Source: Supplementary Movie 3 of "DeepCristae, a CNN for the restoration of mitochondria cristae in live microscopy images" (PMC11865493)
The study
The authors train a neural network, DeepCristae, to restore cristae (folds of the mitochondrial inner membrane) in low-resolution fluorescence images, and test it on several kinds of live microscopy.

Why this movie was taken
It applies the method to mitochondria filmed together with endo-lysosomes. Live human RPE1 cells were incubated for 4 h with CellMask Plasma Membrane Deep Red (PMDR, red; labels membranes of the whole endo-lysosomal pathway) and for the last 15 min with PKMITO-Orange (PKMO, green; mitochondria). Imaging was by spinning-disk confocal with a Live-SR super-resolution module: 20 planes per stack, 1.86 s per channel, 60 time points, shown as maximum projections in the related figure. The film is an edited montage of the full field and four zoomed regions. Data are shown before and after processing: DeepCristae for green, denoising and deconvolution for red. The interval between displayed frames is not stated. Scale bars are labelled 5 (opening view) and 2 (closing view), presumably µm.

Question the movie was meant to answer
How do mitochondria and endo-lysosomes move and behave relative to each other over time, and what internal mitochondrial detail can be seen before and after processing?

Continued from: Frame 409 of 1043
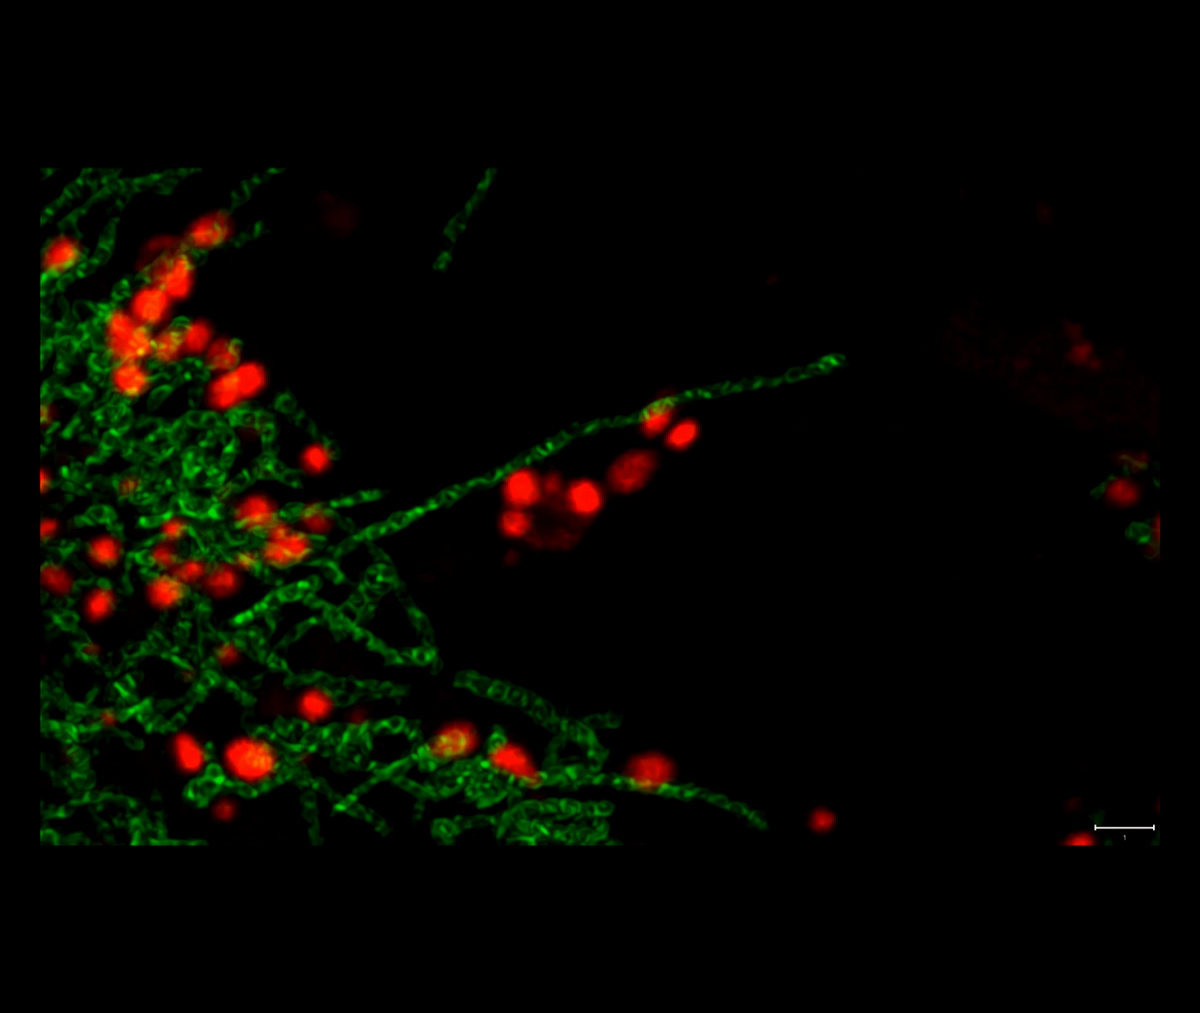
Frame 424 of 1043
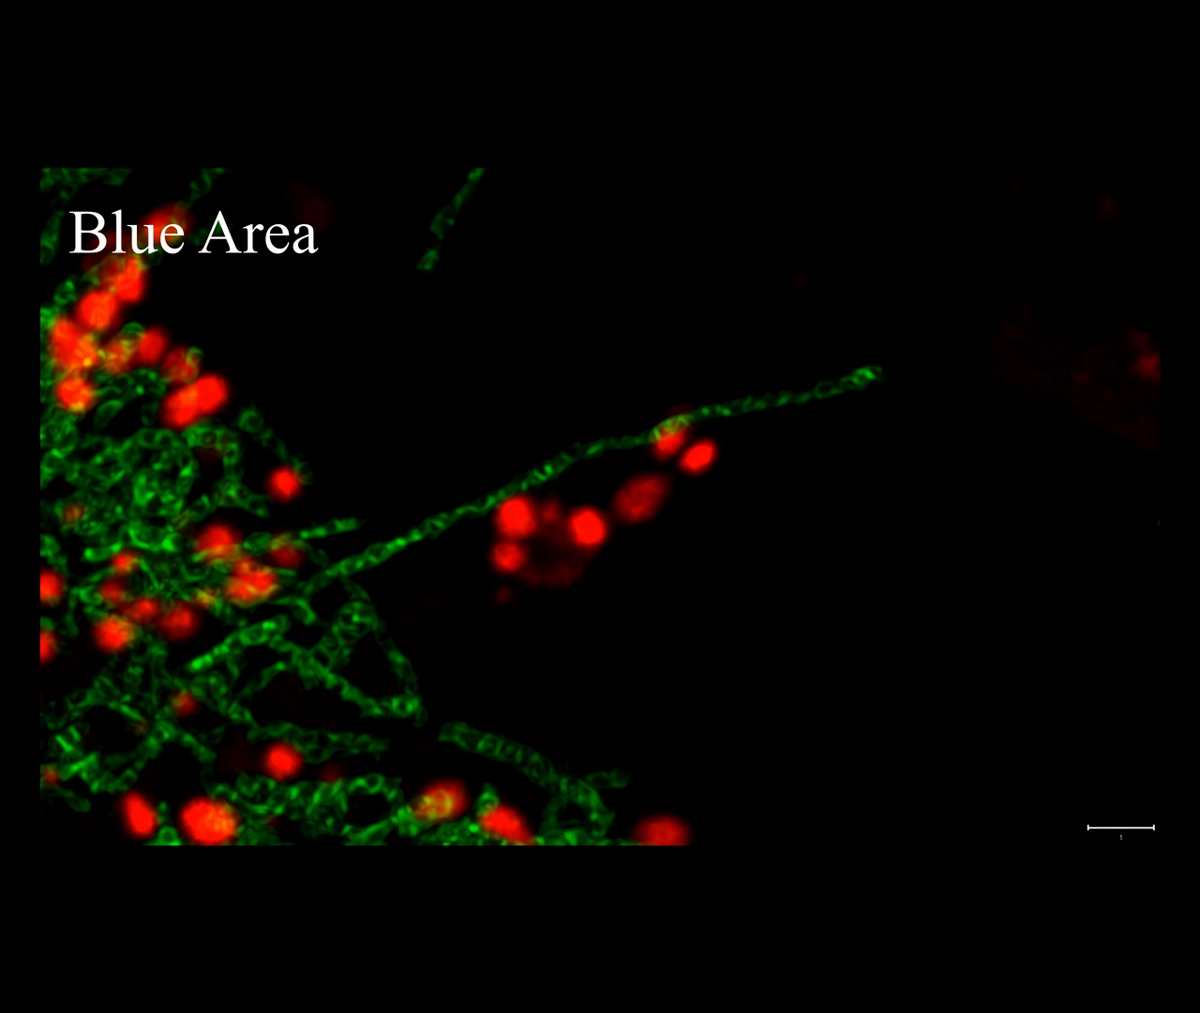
Neither organelle system visibly moves. The scale bar and the spacing from the solitary tubule's tip to its neighbouring endo-lysosomes grow by the same proportion, about a tenth, so the cell still appears to be held at one time point while the view closes in on this tubule and its cluster.

The closer view gives useful sizes. Most bright PMDR compartments here are about 0.5–0.7 µm across, within the range of late endosomes and lysosomes, although blur enlarges them. The dimmer area between the puncta spans about 1 µm, still either one larger endosome or several weakly labelled ones.

The solitary mitochondrion looks narrower than the ladder-like one below the crowded zone, at perhaps 0.2–0.25 µm, with bars less easily separated. It may be stretched along a microtubule, but its cristae may simply fall closer to the resolution limit. Only motion could test whether it is being pulled.

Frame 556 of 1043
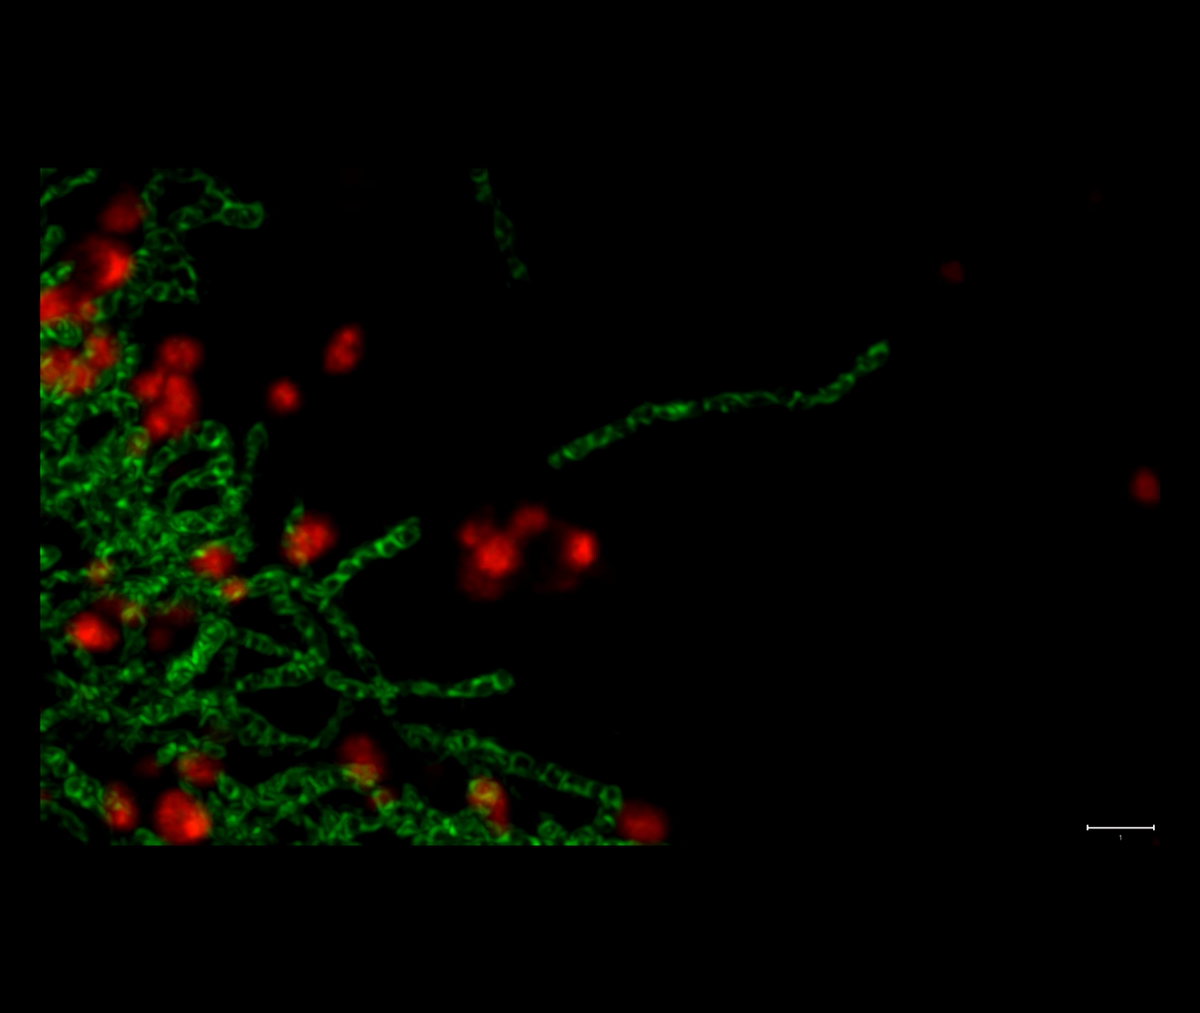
The cell divides its solitary mitochondrion. The tubule first advances, its tip ending about 0.6 µm beyond its start, then abruptly withdraws as the shaft buckles into waves, and keeps retracting until the tip lies some 1.6 µm short of its furthest reach. Several time points after the first buckling it has straightened, and it parts at the marked kink. So the stretch was released well before the cut, and tension at the moment of cutting is not evident. The new ends spring about 0.75 µm apart, then separate more slowly to about 2 µm and hold. The outer daughter keeps its length, near 5.5 µm, moves outward and is unconnected to the network. PKMO keeps its beaded pattern in both daughters. Drp1 rings, often placed by ER, usually do the cutting in mammalian cells; neither is labelled here.

Endo-lysosomes are close by at the break. The cluster lies 1.5–2 µm away when the label appears, jumps inward as the tubule buckles, and its edge is only about 0.3–0.4 µm from the parting point. In HeLa cells lysosomes mark over half of division sites (PMC8429648). Proximity here is not proof of contact, but this cluster may have taken part. Two puncta travel outward along the tubule, while the main cluster is left between the daughters. The cluster's shuttling rules out stable tethering. Nearby, another tubule swings outward from the network.

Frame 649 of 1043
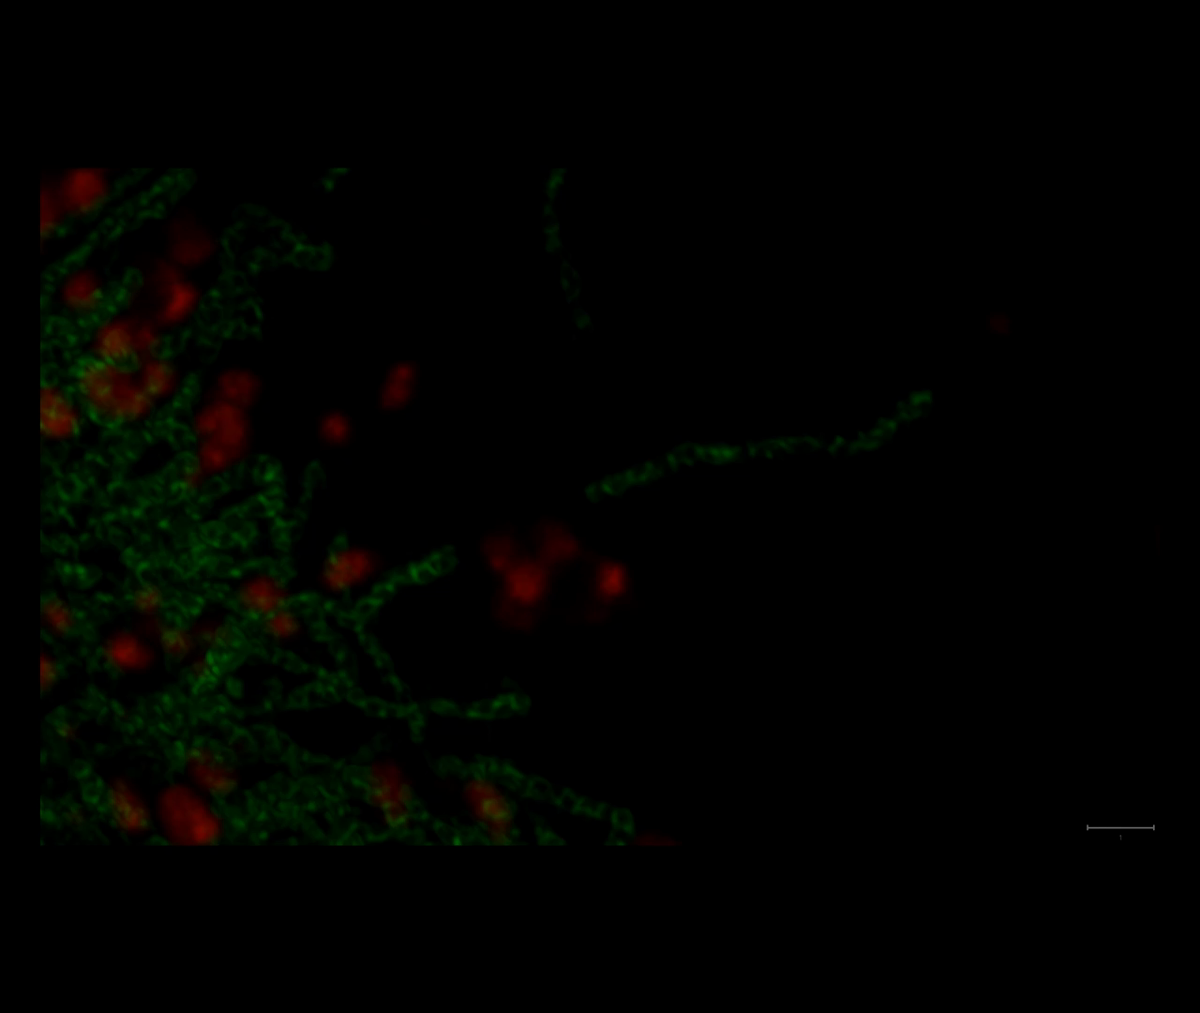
The organelles do not change: mitochondria and endo-lysosomes keep their arrangement while the whole field turns and tilts, so the montage is moving the view over a held time point. PKMO, PMDR and the scale bar then dim together, which is a fade-out rather than depolarisation or bleaching.

The held view shows the state after division. The daughter ends remain about 2 µm apart, but this cannot say how long they stayed separate. The inner daughter is broad and ladder-like, roughly 0.3 µm or more, whereas the outer one tapers from about 0.25 µm near its new end to under 0.2 µm farther out. Retraction may have let the inner end widen, while the outer daughter's thin stretch suggests that it is still drawn out along its length, perhaps on a microtubule.

The endo-lysosome cluster lies beside the gap, with clear space of about half a micrometre from the inner end and slightly more from the outer one. Projection can create false overlap but not false separation, so these labelled compartments are not touching either new end here.

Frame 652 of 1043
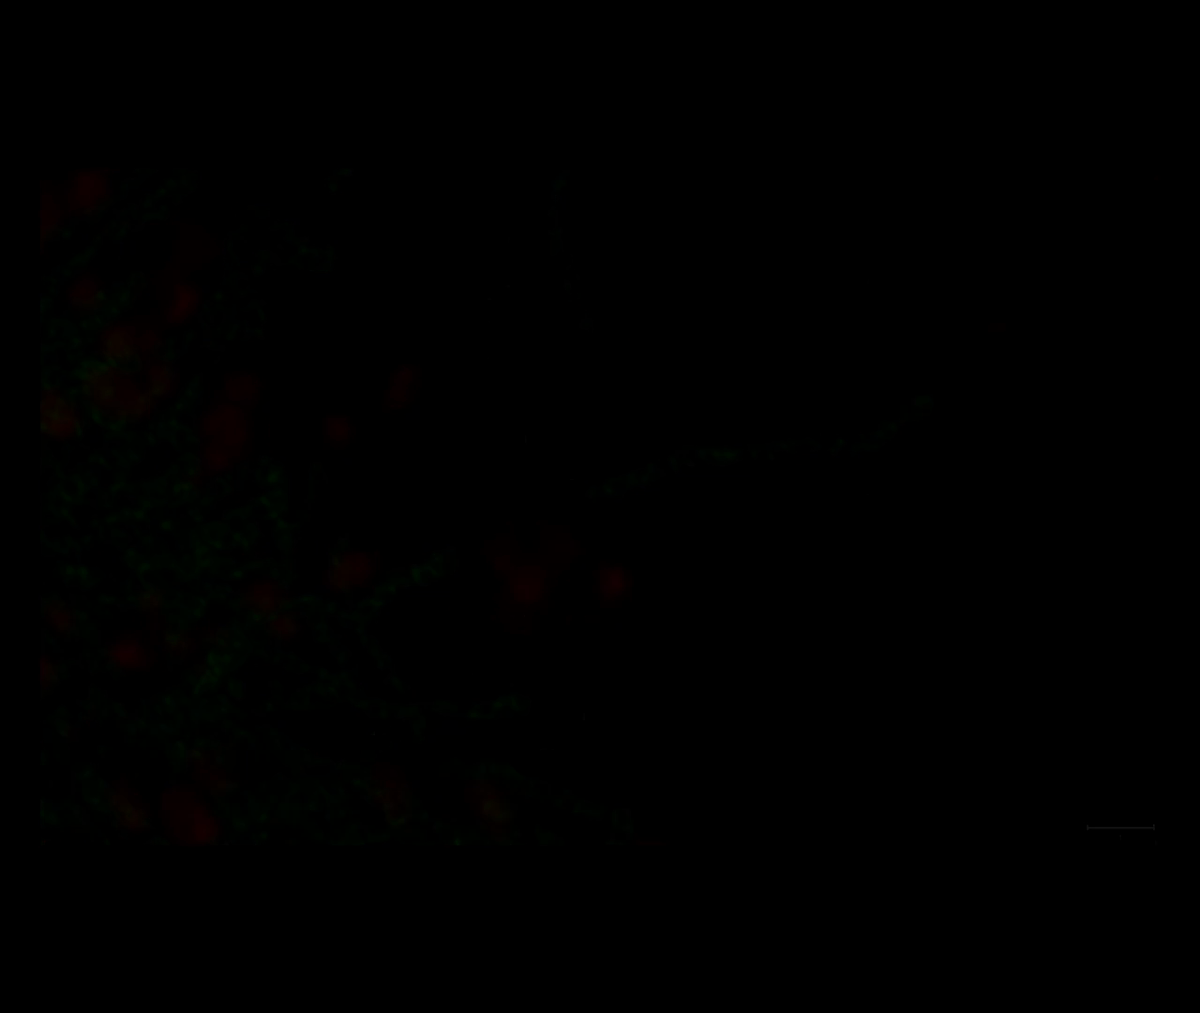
Neither organelle system visibly changes: the mitochondria and endo-lysosomes keep their shapes and spacing while PKMO, PMDR and the scale bar fade together to near-black. Two unrelated dyes and a drawn scale bar cannot share a biological cause, so this fade carries no information about membrane potential, lysosomal content or photobleaching.

The division products remain as they were, with the inner daughter still joined to the network in projection and the outer one isolated. This adds no time to their separation, so refusion afterward remains possible. The endo-lysosome cluster still lies about half a micrometre from the inner daughter's end, far beyond the tens of nanometres typical of membrane contact sites. The lack of labelled contact at this held moment therefore stands, but it does not exclude contact during the cut itself.

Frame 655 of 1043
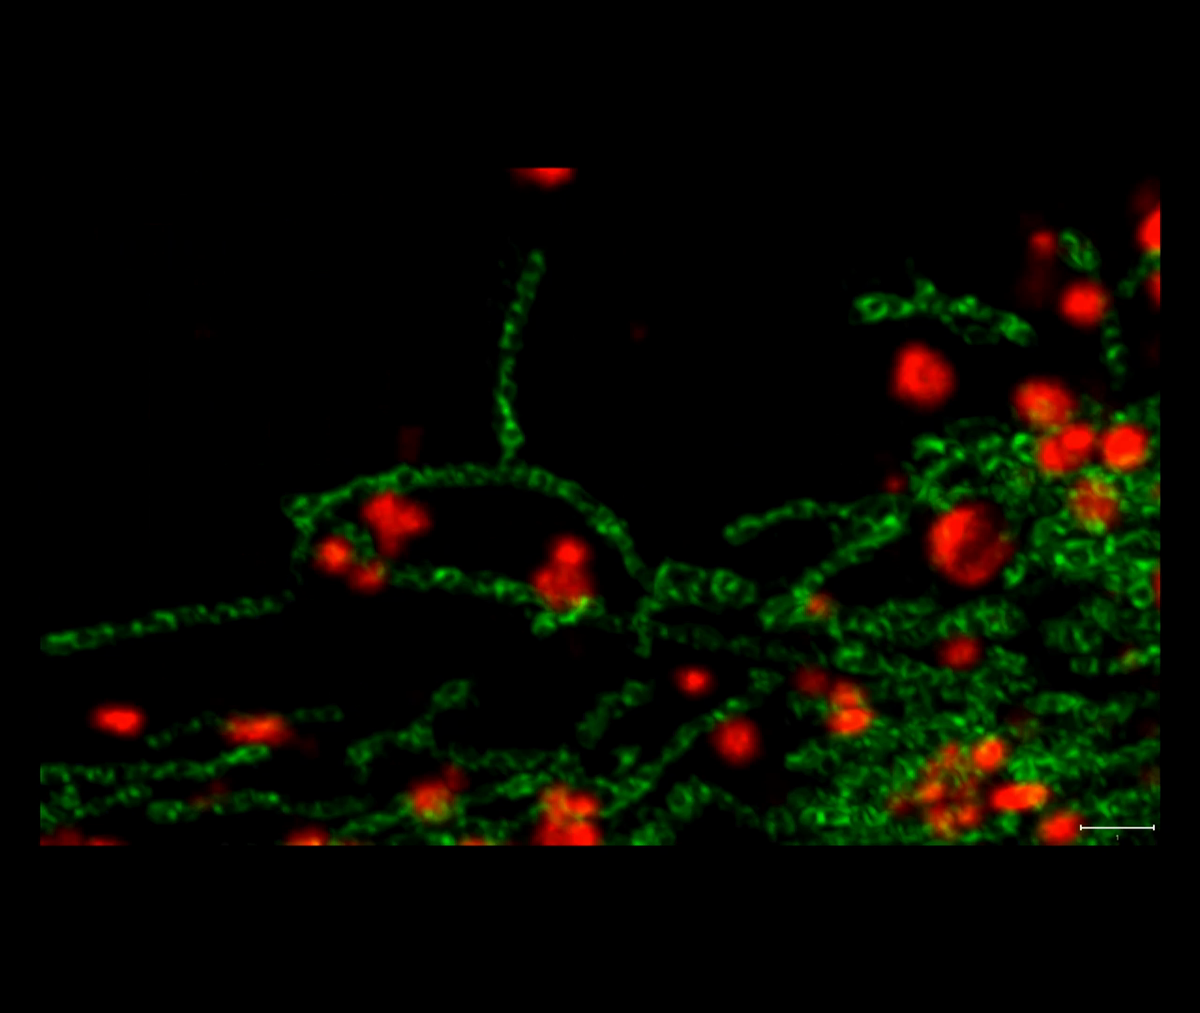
The abrupt change here is a cut to another region, not a response by the cell, so the fate of the divided mitochondrion remains unknown. Here mitochondria run from a dense mass into thinner cytoplasm as separate tubules. One arches outward, with a side tubule reaching its crest, and nearly encloses a space with a second tubule. The crest could be a branch point made by fusion, an end resting against a wall, or two tubules crossing in projection.

PKMO shows bright edges and cross-bars, consistent with cristae, in thin and broad tubules alike. Endo-lysosomes cluster at both ends of the lower tubule, close enough for contact but not proving it.

One large PMDR compartment near the mass, roughly 1.1 µm across if the bar is 1 µm, has a bright crescent and dim interior. It is probably a swollen late endosome or endolysosome with labelled limiting membrane, perhaps with smaller compartments pressed against it.

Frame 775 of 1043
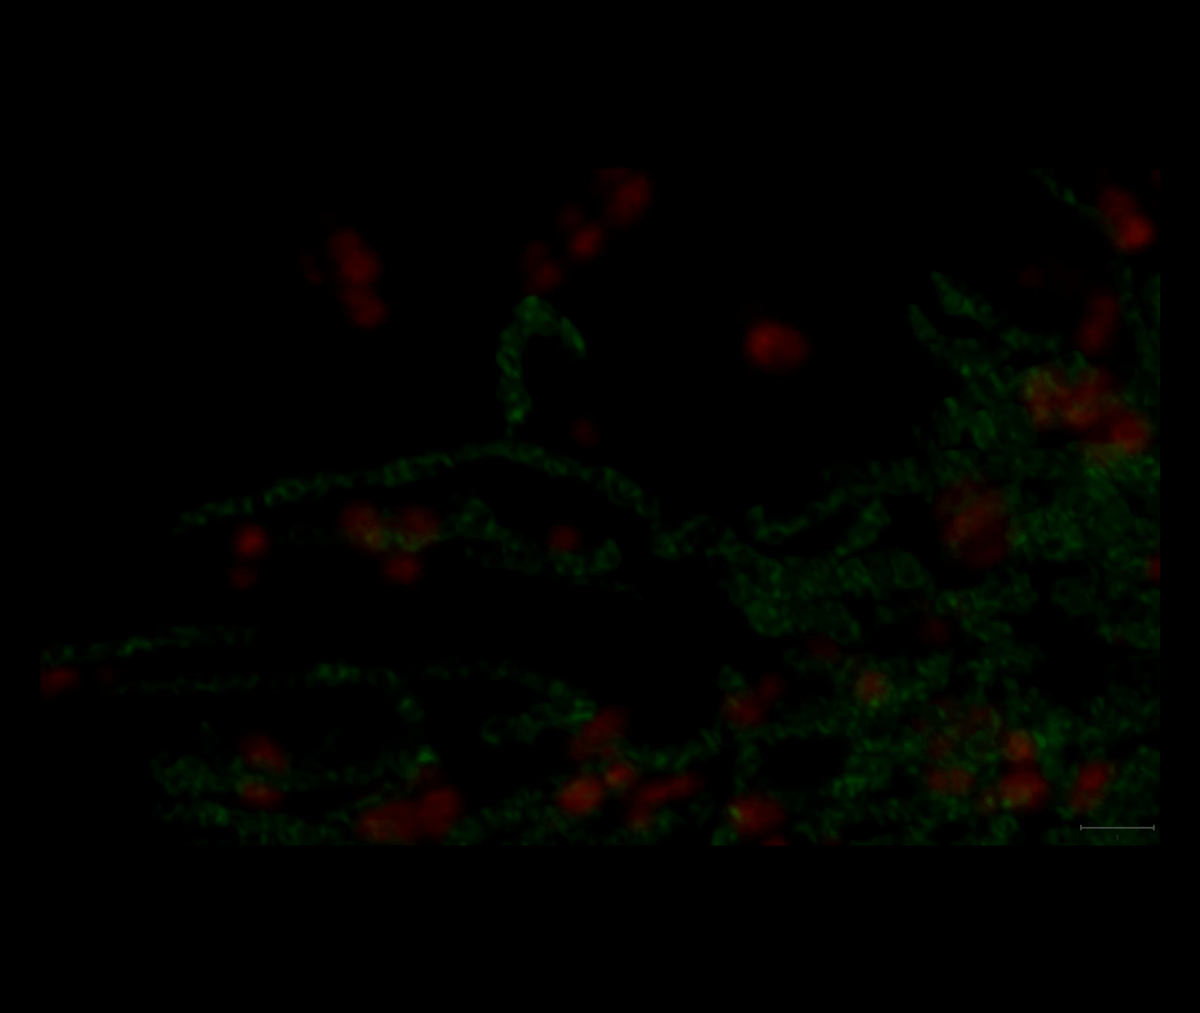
The arched mitochondrion parts from the tubule leading to the periphery, right where a small endo-lysosome sits. A thin, bent link beside this punctum first joins the two. It is then lost, and the ends separate to more than 1.5 µm while the arch's freed end straightens outward. This fits fission at a lysosome-marked site, but without Drp1 or depth it could be two touching tubules coming apart. The movie calls this endosome static, yet it creeps outward by up to about 1 µm.

The hooked side tubule's link to the arch's crest opens and closes repeatedly, as a thread or a clear gap, so it looks more like an end touching or loosely joined than a stable branch.

Other puncta slide along the lower tubule and gather near its outer end, probably carried by motors. That tubule also loses its apparent link to the mass and thickens. Nearby, a mitochondrion bends until its tip abuts a large endo-lysosome, which later moves away, so any contact is temporary.

The swollen PMDR compartment shows two lobes across a dark slit, so it may be two pressed vesicles rather than one. The final dimming is a fade-out.

